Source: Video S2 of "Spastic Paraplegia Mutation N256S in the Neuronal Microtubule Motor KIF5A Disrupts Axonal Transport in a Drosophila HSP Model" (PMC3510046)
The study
The human disease is caused by mutations in KIF5A, a heavy chain of the microtubule motor kinesin-1. The authors express fly Kinesin heavy chain (Khc) carrying the matching mutation (N262S; human N256S) in the motoneurons of flies that keep their own normal Khc, and examine behaviour, axons and synapses.

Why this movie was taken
It is one of three movies of larval locomotion, each with a different Khc transgene combination. This larva expresses mutant and extra wild-type Khc together (D42>Khc wt+N262S; D42-Gal4 is the motoneuron driver). The companion movies show mutant Khc alone and wild-type Khc alone. A single 4-day-old third-instar (L3) larva at 25°C is placed on a thin slice of apple juice agar and filmed through a stereomicroscope camera. Single panel, ordinary colour video, no fluorescent marker. The methods give recording at 30 frames per second, and the movie is shown at 30 fps; there is no printed clock or scale bar.

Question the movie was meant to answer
How does a larva of this genotype move and hold its body on the agar?

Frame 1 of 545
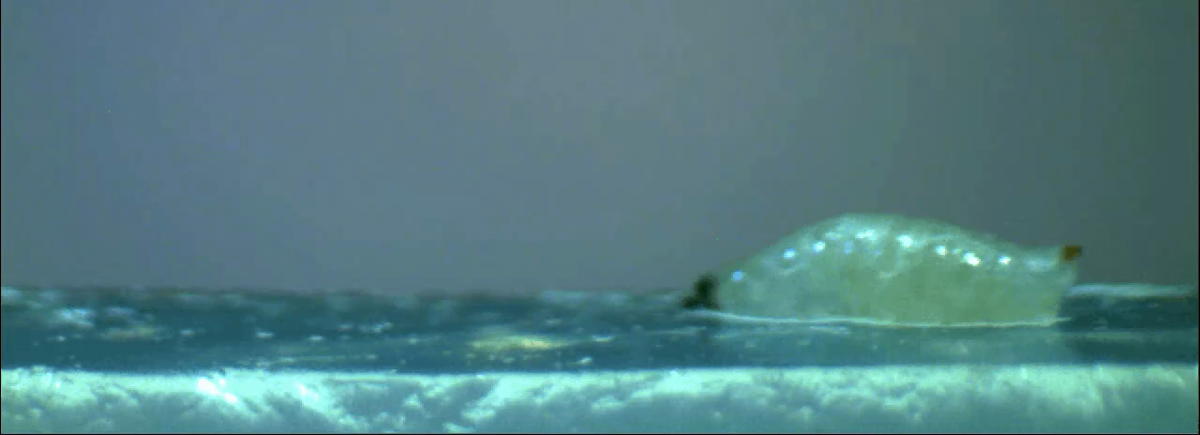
A fly larva crawls by peristalsis: motoneurons in the ventral nerve cord activate body-wall muscles segment by segment, usually from tail to head, while the mouth hooks grip at the front. Those muscles squeeze a fluid-filled body, so posture as well as propulsion depends on balanced motor output along the body. Each motor axon relies on kinesin-1 to carry cargo outward along microtubules, and in larvae the axons to posterior segments are the longest. In other work, loss of Khc function causes axonal cargo jams and a tail that flips upward as ventral muscles weaken more than dorsal ones. Here, motoneurons carry N262S Khc, extra wild-type Khc and the endogenous protein, so the test is whether added normal motor offsets the mutant one.

At the start the larva is short and arched, thickest at mid-body, with its ventral side flat against the agar. The dark mouthparts touch the surface at the head end, and the brown posterior spiracles cap the opposite end. The spiracles sit high on the rear, but the tail's underside still rests on the agar, so there is no clear tail flip. The compact shape probably reflects contracted segments, perhaps partway through a stride; one frame cannot separate this from a fixed posture.

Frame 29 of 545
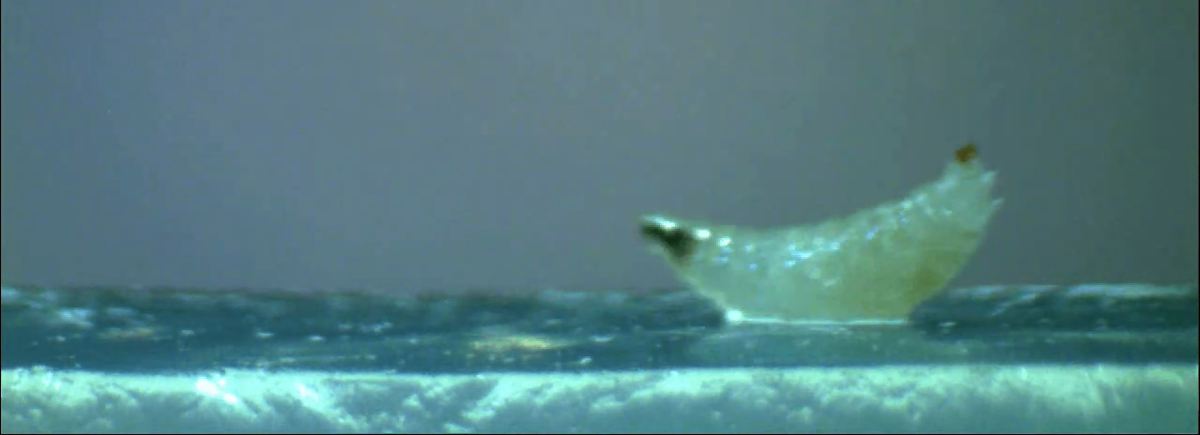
The larva now shows the tail flip that was absent at the start: its posterior segments bend dorsally while the front still grips. The tail lifts off the agar within about a third of a second, swings upward and forward until about two thirds of a second, then stays raised. The head then rears too, leaving only the mid-ventral body on the agar.

Posterior contraction with forward tail movement normally starts a crawling wave, so this may be a stride in which dorsal muscles shorten without enough ventral opposition. That fits weak motor output to posterior ventral muscles, probably from impaired kinesin-1 transport in their long axons, although no axon is visible here. If so, extra wild-type Khc has not fully offset N262S. The quick head lift shows that the anterior muscles are still active, though it could be a search movement. Since the tail began flat, the posture is not fixed; whether the flip recurs with each stride remains to be seen.

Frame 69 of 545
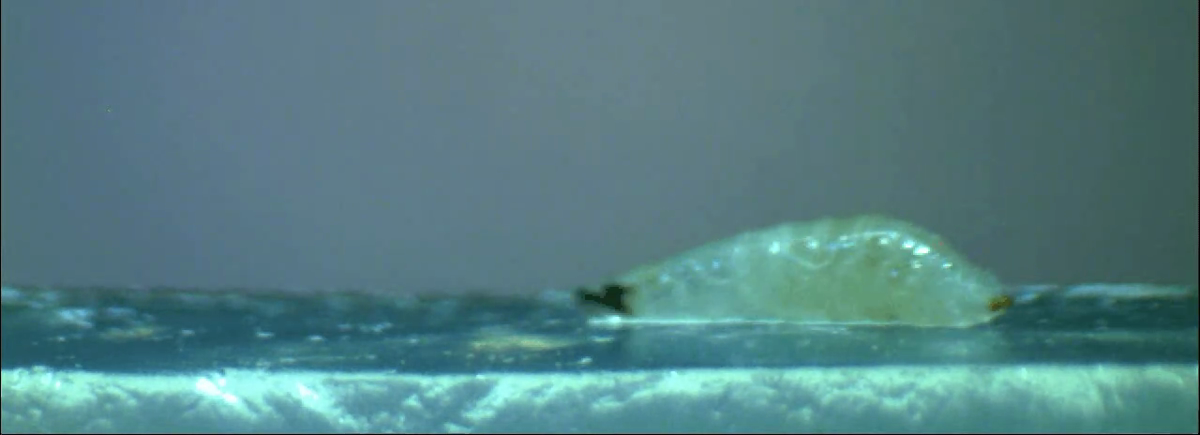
The larva completes a lift-and-lower cycle: it replants its head, stretches forward and brings its tail back to the agar. The head is down within about 0.4 seconds, whereas the tail takes about 1.2 seconds. The rear edge of the ventral contact barely moves until contact spreads to the tail at the end, so the tail is lowered behind a stationary mid-body. As the tail lands, the withdrawn mouthparts slide out again for a second, low forward reach. This fits the end of a peristaltic wave, with posterior segments relaxing as anterior ones extend.

The back turns from concave to humped, so dorsal shortening has been released. Ventral muscles may help pull the tail down, but dorsal relaxation, body-fluid pressure and gravity could also do it. The full recovery argues against lasting paralysis of the tail and fits a transient dorsal-ventral imbalance during the stride. Extra wild-type Khc may therefore provide partial rescue, but that needs comparison with the companion larvae. The body is now longer and its spiracles lie lower than in the first frame, which probably caught the larva at stride onset rather than at rest.

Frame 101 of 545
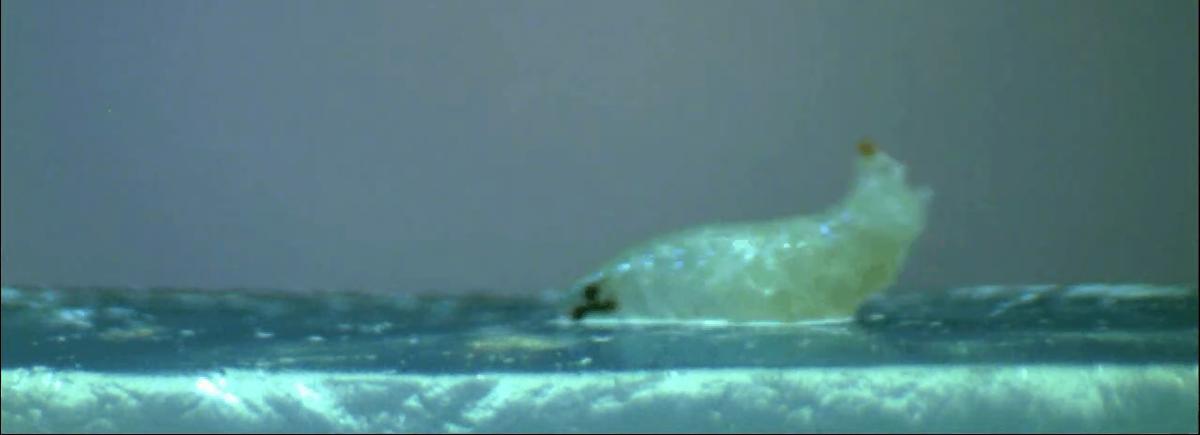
The larva flips its tail again as the next stride begins, which answers the earlier question of recurrence: the flip has now accompanied two successive tail contractions, with the underside letting go about 2.8 seconds apart. The mouthparts first plant against the agar and stay there. The spiracles then tip up slowly while the underside still touches. Over the last third of a second the ventral contact peels away toward the mid-body, and the tail swings forward to near vertical. The hump on the back shifts headward before flattening, as expected if a contraction wave is moving forward.

The posterior back becomes concave before the underside lets go, so dorsal shortening probably starts the lift, with too little ventral tension to hold the tail down. Normal larvae also lift the tail slightly at stride onset, so the exaggeration, rather than the lift itself, suggests weak posterior motor output. Impaired kinesin-1 transport could cause this, but uneven circuit activation would look similar.

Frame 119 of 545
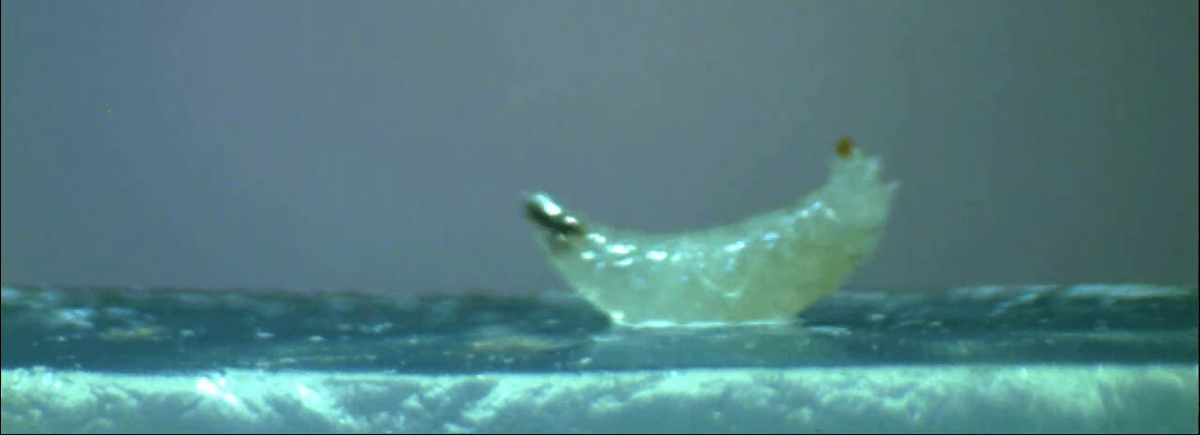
The contraction now reaches the front: the dorsal bend spreads headward until the larva rocks on its mid-ventral body with both ends raised. Over the first third of a second the mouthparts stay near the agar while the tail swings forward and the ventral contact keeps peeling toward the mid-body. The remaining hump flattens, then the mouthparts lift, and the head rears steeply. Repeated video frames make the exact speed uncertain.

This tail-then-head order repeats the first cycle, so the head lift is probably the wave's arrival at the front rather than only a search movement. Normal larvae also release their mouth hooks then, but usually reach forward rather than bend this far. If dorsal pull also dominates in front, a deficit limited to the longest axons would not explain the whole posture. As the head rears, the contact patch and tail shift slightly rearward, suggesting that lost head grip lets the body rock or slip back.

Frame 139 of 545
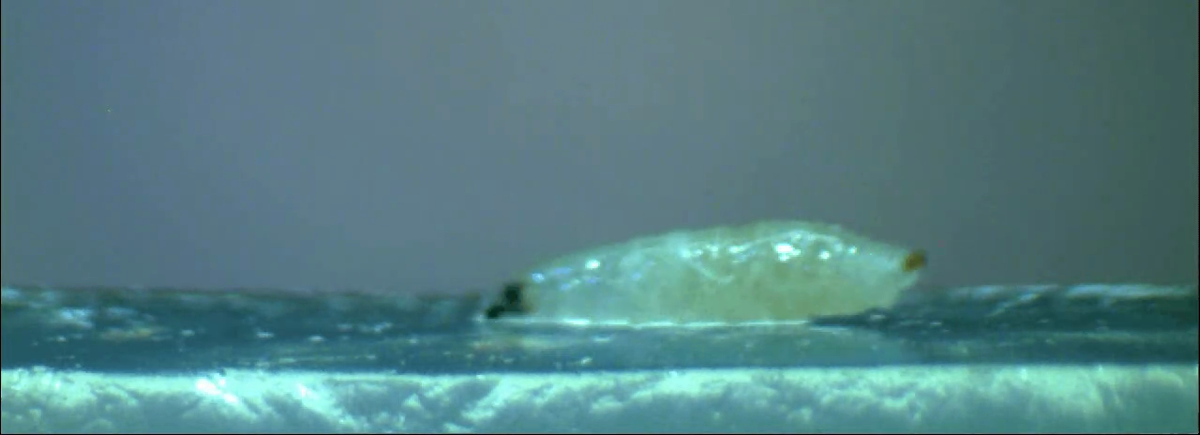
The larva ends its second lift-and-lower cycle, again bringing the raised tail most of the way down, so the dorsal bend belongs to the stride and is not a locked posture. The head reaches forward and down first, with the mouthparts meeting the agar after about half a second. The tail sinks slowly from the outset, then drops faster as the mouthparts settle and ventral contact spreads to the head. The posterior underside has not yet fully landed, and the rear contact edge hardly moves.

The back straightens from the front toward the tail, and the last segments stay dorsally bent longest before the back becomes humped. A simple tail-to-head wave should release posterior muscles first, so dorsal tension probably lingers there, or weak ventral muscles are slow to pull those segments down. Returning body fluid and the renewed head anchor could also drive the late drop. Kinesin-1 defects in motor axons could cause weak or mistimed posterior output, but posture alone cannot show which.

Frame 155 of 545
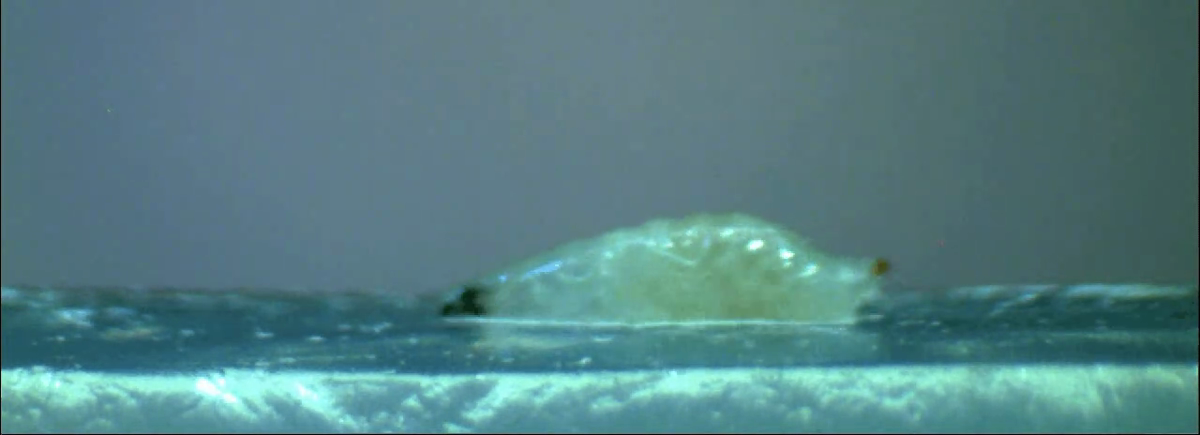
The larva finishes lowering its tail and starts a third stride almost without pause. The tail drops within about a tenth of a second, and ventral contact then spreads back under the last segments. The mouthparts next advance along the agar by roughly a tenth of a body length, and the spiracles soon begin to tip up and shift forward. This net advance shows that the cycle still produces propulsion, despite the exaggerated bending.

Head extension and tail contraction overlap, so fluid displaced from the shortening rear, which deepens the mid-body hump, may help push the head forward. The back just ahead of the spiracles becomes concave while the underside still rests on the agar, repeating the dorsal-first onset of the second flip. The fast landing shows that the posterior segments can straighten quickly, so the deficit is probably in dorsal-ventral balance during contraction. Impaired kinesin-1 transport remains a possible cause, but this much lift could still be normal stride onset.

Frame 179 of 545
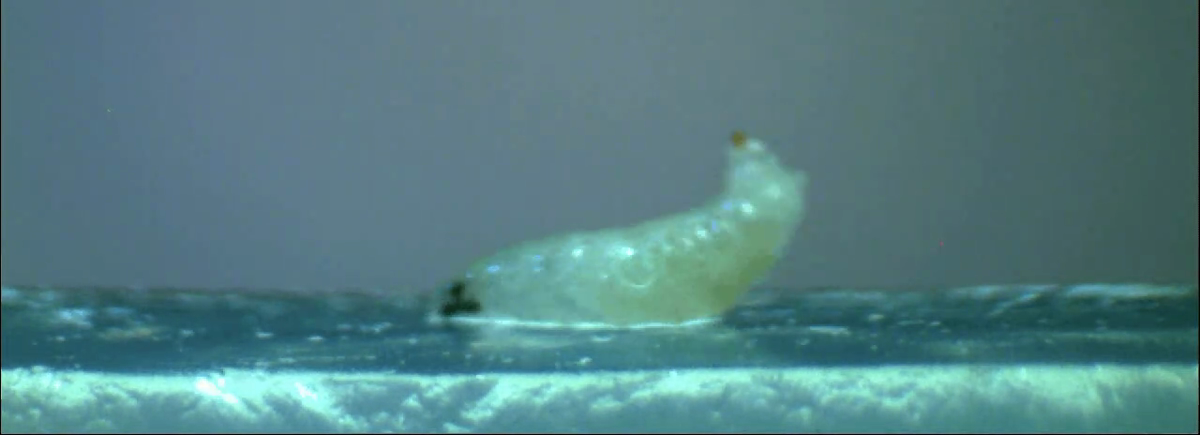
The larva carries its third stride into another full tail flip, so the lift left open in the last note was not just normal stride onset. The spiracles tip up while the underside still rests on the agar. The last segments then peel free, and within about half a second the tail rears nearly upright and roughly a third of the ventral contact is lost. Dorsal bending again precedes ventral release, now in three strides.

The mouthparts stay planted throughout, so the flip does not need the head to rear. The hump travels headward and flattens, while a pale internal line, probably a tracheal branch, folds into a tighter loop; both fit a forward-moving wave that shortens successive segments. Wave direction therefore looks preserved, while dorsal pull probably exceeds ventral tension in the contracting rear. Weak output from long, kinesin-1-impaired motor axons could explain this, with extra wild-type Khc giving incomplete compensation, but neither transport nor muscle force is visible.

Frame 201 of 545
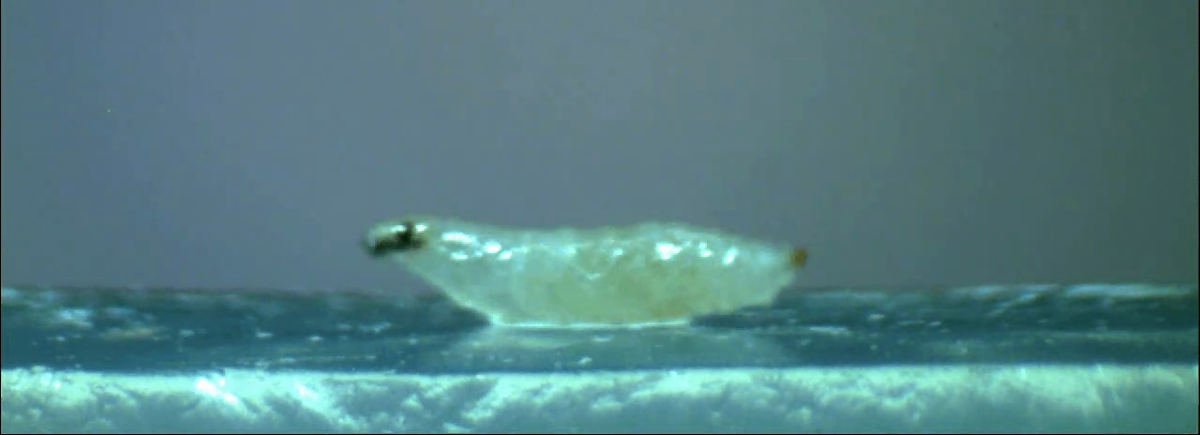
The contraction wave reaches the front and the larva unbends at both ends. The tail peels slightly further, then holds for about a tenth of a second. The mouthparts let go and the head rears within another quarter second, repeating the tail-then-head order. As in both earlier cycles, the tail starts sinking as the head lifts. This time it is nearly level about 0.4 seconds later, while the head stretches forward, still off the agar. That weakens my earlier suggestion that a renewed head anchor drives the tail's drop.

The pale internal loop opens into a shallow V and the posterior back turns from concave to humped, so the middle and rear segments are lengthening as dorsal tension falls. The rear contact edge barely moves and the last segments' underside remains raised, so relaxation, body-fluid pressure and gravity may lower the tail with little ventral pull. Rapid release again argues for a transient dorsal-ventral imbalance, which kinesin-1 impairment could cause.

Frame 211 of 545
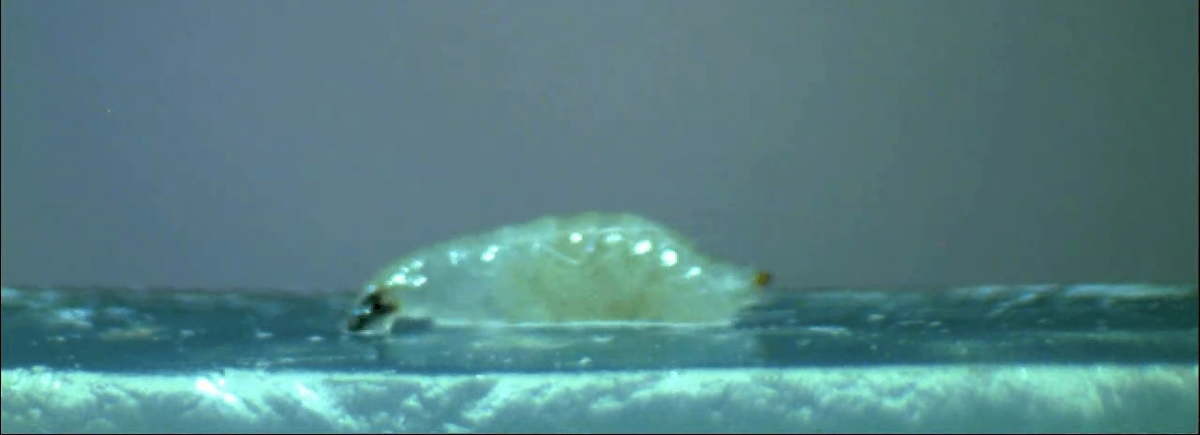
The larva ends its third lift-and-lower cycle and probably begins a fourth stride at once. The tail lands first this time, within about a tenth of a second, while the head is still clear of the agar, and ventral contact spreads back under the posterior segments. In the first two cycles the head came down first. This reversal shows that a planted head is not needed to lower the tail, so the renewed-anchor idea can be dropped for this cycle.

The head then curls down and plants its mouthparts, and ventral contact spreads forward almost to them. The front's downward curl suggests that anterior ventral muscles still flex it, although dorsal relaxation and gravity could help.

Even before the mouthparts settle, the grounded tail creeps forward. The spiracles then tip up, the back ahead of them becomes concave and the mid-body hump deepens. Posterior contraction has probably restarted with the same dorsal bias, consistent with incomplete rescue, but this lift is still small enough to be normal.

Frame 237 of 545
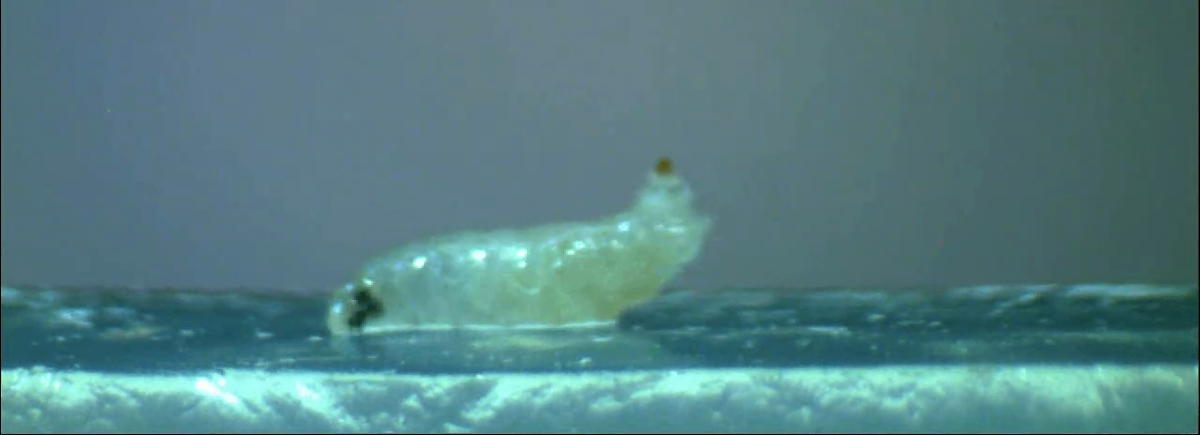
The larva carries its fourth stride into another full flip, confirming that the small lift in the last note was its onset. For nearly half a second the spiracles tip up and forward and the posterior back grows concave, while the underside barely loses ground. The ventral surface then peels away quickly, losing about a quarter of its contact within roughly 0.4 seconds as the last segments swing upright. Dorsal shortening again comes before ventral release, now in four strides.

The hump moves headward and flattens, and the pale internal line folds into a loop, so the wave still appears to travel forward in normal order. The head stays on the agar, but late in the lift its pale tip pushes ahead of the dark mouthparts. Fluid displaced from the shortening rear, or early head extension, could cause this.

This regularity favours a persistent dorsal-ventral imbalance during posterior contraction. Incompletely compensated kinesin-1 transport in long motor axons probably contributes, though uneven circuit drive would look the same.

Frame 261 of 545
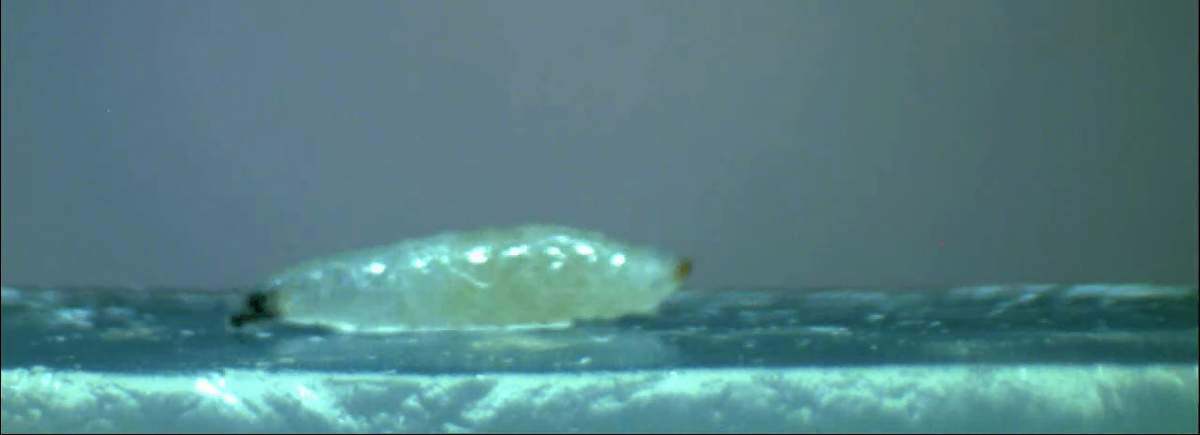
The larva finishes its fourth contraction wave and lengthens at both ends. The rear underside peels a little further while the mouthparts lift and the head rears within about a quarter second, keeping the tail-then-head order. The tail starts sinking as the head reaches its peak. Both ends then descend together over roughly 0.4 seconds, until the mouthparts meet the agar about a quarter of a body length ahead of their last hold.

The mouthparts sit behind the pale head tip until the head is up, then project beyond it. They were therefore probably withdrawn into the head, a better explanation for the pale leading tip than fluid push alone. Hook release and reach still look coordinated.

The back turns from concave to humped and the pale internal loop opens, so dorsal tension is falling. The rear contact edge barely moves meanwhile, and the last segments remain slightly raised. This again fits passive lowering with weak ventral pull, possibly from incompletely rescued kinesin-1 transport, though gravity and fluid pressure could dominate in any larva.

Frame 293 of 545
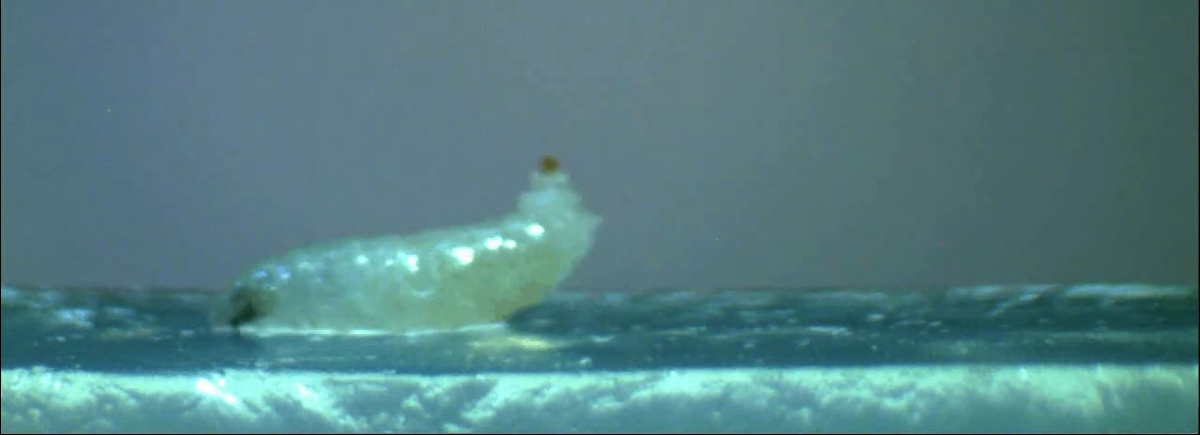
The larva sets its tail down and goes straight into a fifth stride with another full flip. About a fifth of a second after the mouthparts plant, ventral contact spreads back under the last segments. The spiracles then shift forward and tip up, and the posterior back turns concave while the underside stays almost grounded. Only in the last third of a second does the underside peel away, losing about a third of its contact as the tail swings upright. Dorsal shortening again comes first, and the pale internal loop tightens as the hump moves headward.

The mouthparts barely move while the pale head tip slides ahead of them. The withdrawal I proposed is therefore probably the head advancing over anchored hooks, which would help pull the body forward.

The flips have come closer together, from nearly three seconds apart at first to about two now, yet the posture is much the same. Stride rate can therefore change without the bending changing with it. The fault more likely lies in dorsal-ventral motor balance, perhaps from kinesin-1 impairment that added wild-type Khc does not fully offset, although biased circuit drive remains possible.

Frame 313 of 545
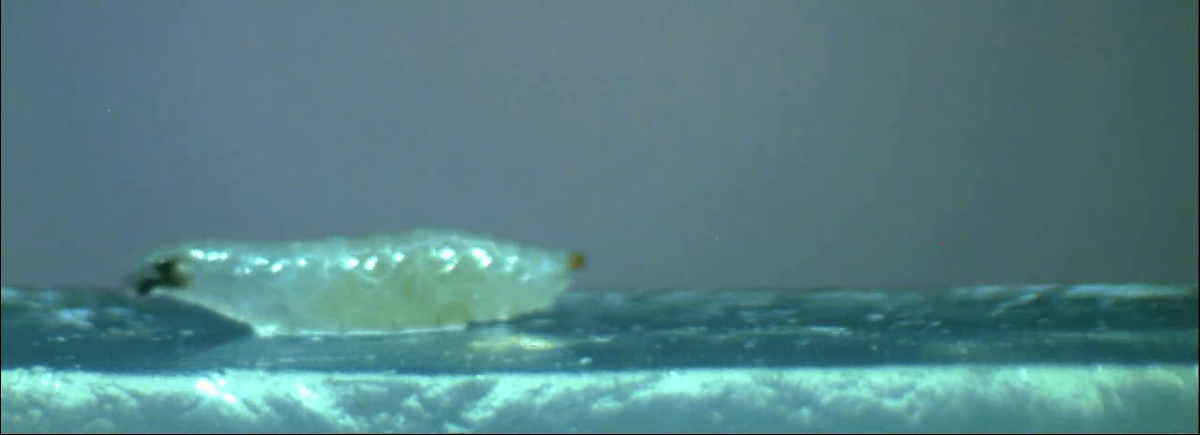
The larva's fifth contraction wave reaches the front, and the body then unbends and lengthens. The rear underside peels a little further as the mouthparts let go and the head lifts, keeping the tail-then-head order. The mouthparts still sit behind the pale head tip after losing the agar, so anchoring alone does not keep them there; muscles probably hold them retracted until the head extends. They then project forward, about a quarter of a body length ahead of their last hold, but have not replanted.

The tail sinks slowly as the head rears, then faster, going from nearly upright to almost level in under half a second while the head is airborne. This again shows that lowering the tail needs no head anchor. The concave back becomes humped and the pale internal loop opens into a V, so dorsal tension is probably falling. The rear contact edge barely moves until the end, which fits relaxation, fluid pressure and gravity with little ventral pull. Incompletely rescued kinesin-1 transport could weaken that pull, but the posture cannot prove it.

